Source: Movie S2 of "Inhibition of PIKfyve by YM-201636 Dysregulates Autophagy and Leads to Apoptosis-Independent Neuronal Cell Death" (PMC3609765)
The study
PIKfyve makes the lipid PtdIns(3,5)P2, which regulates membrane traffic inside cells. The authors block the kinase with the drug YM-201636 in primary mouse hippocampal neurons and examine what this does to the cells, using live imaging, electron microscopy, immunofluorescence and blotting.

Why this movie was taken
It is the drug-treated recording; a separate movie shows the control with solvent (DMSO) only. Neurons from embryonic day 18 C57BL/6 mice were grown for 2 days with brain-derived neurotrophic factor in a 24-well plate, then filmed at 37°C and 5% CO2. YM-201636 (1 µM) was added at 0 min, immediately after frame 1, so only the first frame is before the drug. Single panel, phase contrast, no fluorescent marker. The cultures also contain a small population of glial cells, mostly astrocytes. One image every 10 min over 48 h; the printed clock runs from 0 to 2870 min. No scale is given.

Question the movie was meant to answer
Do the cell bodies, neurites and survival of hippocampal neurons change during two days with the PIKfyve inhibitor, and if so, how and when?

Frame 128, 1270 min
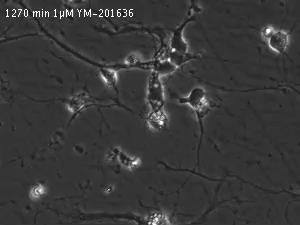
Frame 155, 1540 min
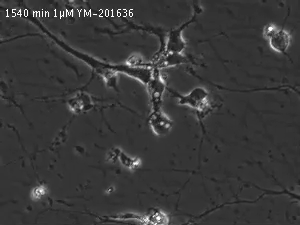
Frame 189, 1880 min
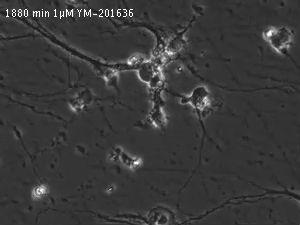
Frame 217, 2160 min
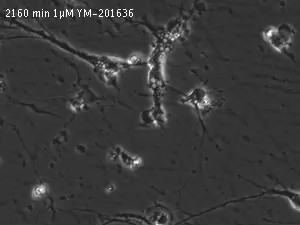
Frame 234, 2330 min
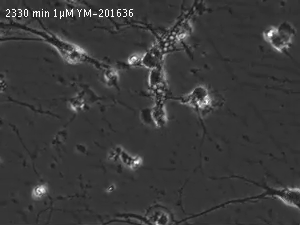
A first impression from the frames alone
A packed vacuolated soma loses its bright compartments in about an hour with the drug still present: recovery, or lysis into a ghost. The bottom-edge soma fills with round refractile compartments from about 1060-1140 min and is still packed at 1720 min. By 1800 min it is a flat disc with a broad ring-like rim and few bright compartments. My notes called this possible reversal, but the disc then looks almost unchanged to 2870 min, which also fits a lysed, ballooned ghost. If the cell is alive, it cleared its vacuoles while neighbours were still acquiring theirs, so loss of the drug from the medium is a poor explanation. PIKfyve inhibition is reported to promote secretory or exocytic release in other cells, so expulsion of swollen endolysosomes is a possible route. If it is dead, one of the few apparent survivors of vacuolation drops out of the argument that vacuoles and death separate.

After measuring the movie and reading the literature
A vacuole-packed cell probably bursts rather than recovers
One brain-culture cell packed with drug-induced bubbles lost them within an hour as its whole body collapsed, most likely because it burst, but no dye was used to prove it and one neighbour lost most of its bubbles hours before collapsing.

No dye reports membrane integrity in this movie, so death is inferred from form and movement, in one cell cut by the frame edge.

That cell fills with bright vacuoles in the PIKfyve inhibitor and then loses them. The reader saw this correctly; the loss is slightly earlier, 1690 to 1750 min, when bright pixels fall from 183 to 15 and do not return. The largest bright area fades first, the halo of the whole soma collapses, and a flat disc with an outlined dark nucleus remains. A thin rim then creeps outward on 5 of 6 measured rays, by 0.5-2.2 px, and advances no further. Vacuoles elsewhere stay bright through the same frames, so a small sharpness change seen in other objects does not explain the loss.

Movement favours death without proving it. Over an hour the disc changes by 0.31, later 0.23, of its contrast; two regions judged live change by 0.74-0.92 and corpses by 0.10-0.19. Against this, the disc is never as still as a corpse: over 4 h between codec keyframes it scores 0.40-0.55 against 0.13-0.34, and at 10-min steps it is no quieter than before until late. Ghost swelling and adjacent neurites could account for that, but this is inference.

Two other cells point different ways. A left-hand neuron with few vacuoles collapses at about 1240-1280 min, and a disc-like swelling grows beside it, so a disc need not mean cleared vacuoles. The column-base cell, however, loses most bright vacuoles by about 1610 min, yet remains outlined and moving until it contracts abruptly between 1770 and 1780 min. Of two vacuole-rich cells followed through loss, it coincided with collapse in one and preceded it by about 3 h in the other. Vacuole loss is therefore not a general sign of lysis. No comparable collapse was seen in the one DMSO movie.

I put lysis of the bottom cell at about 85% and survival with clearance at about 10%. What broke the membrane, and whether vacuoles burst or merely lost contrast, is untested.

The paper already reports vacuolation followed by caspase-independent death at 18-48 h, and plots vacuolated fractions falling as deaths rise. Vacuolation ending in rupture is known as methuosis, including a PIKfyve/tubulin inhibitor; true resolution is described after washout. What remains new is the time course of one collapse, of low interest. Propidium iodide time-lapse with a LAMP1 reporter would decide it.

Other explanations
Recovery or clearance by exocytosis/fission with the cell alive: about 10%. For: vacuoles go, rim persists, residual motion exceeds corpses, and the column-base cell shows vacuole loss can precede collapse. Against: halo collapses in the same hour, no renewed vacuoles, low motion, rim does not advance. Published resolution follows drug washout, most cells normal within 8 h. 
Clearance first, death minutes later: part of the above, since the brightest area fades 10-20 min before the halo; 10-min sampling cannot separate it from contrast loss on leakage. 
Focus/display: about 1%; a small sharpness change exists elsewhere but does not remove vacuoles there. 
Codec freezing: about 1%; keyframe-to-keyframe test still gives low motion. 
Cell displaced or hidden below the image edge: about 3%; not visible, not excluded. 
Neuron or glia: cannot tell; both vacuolate and die in the paper.

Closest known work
Nearest: PMC3609765 (opened; source) - same drug, cells and movie; vacuolation then caspase-independent death as population curves. Left as new: only the time course of one cell's collapse. 
PMC3118192 (opened, passages): methuosis in glioblastoma, vacuolation then rupture with EM membrane breaks; different drug, cell and vacuole origin. 
PMC8799717 (opened, passages): PIKfyve/tubulin inhibitor in lymphoma, caspase-independent death with loss of membrane integrity; says PIKfyve inhibition alone does not explain it. 
PMC10803372 (opened, passages): vacuoles resolve after drug washout in living cells; here no washout is described. 
PMC6150535 (opened, passages): bafilomycin reverses apilimod vacuoles; needs a second drug. 
PMC6335761 (abstract in search only): MOMIPP methuosis ending in membrane rupture. PMC4044715 could not be opened.

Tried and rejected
First rim radius by darkest pixel jumped to a neurite or the nucleus; replaced by kymographs (14) and windowed rays (35). First reference boxes missed part of several somata; re-measured in 34. My earlier statement that sharpness elsewhere merely did not fall was incomplete: it rose (34). My earlier description of the column-base cell as a swollen dark body, offered as support, was wrong: a check shows a spread, outlined, moving cell until frame 178, so it is now counted against a general lysis rule. The granular patch in the DMSO movie looks like a flat moving cell, not a ghost (10). Searches on exocytic release (21, 22) returned nothing directly on point, so that route is neither supported nor refuted.

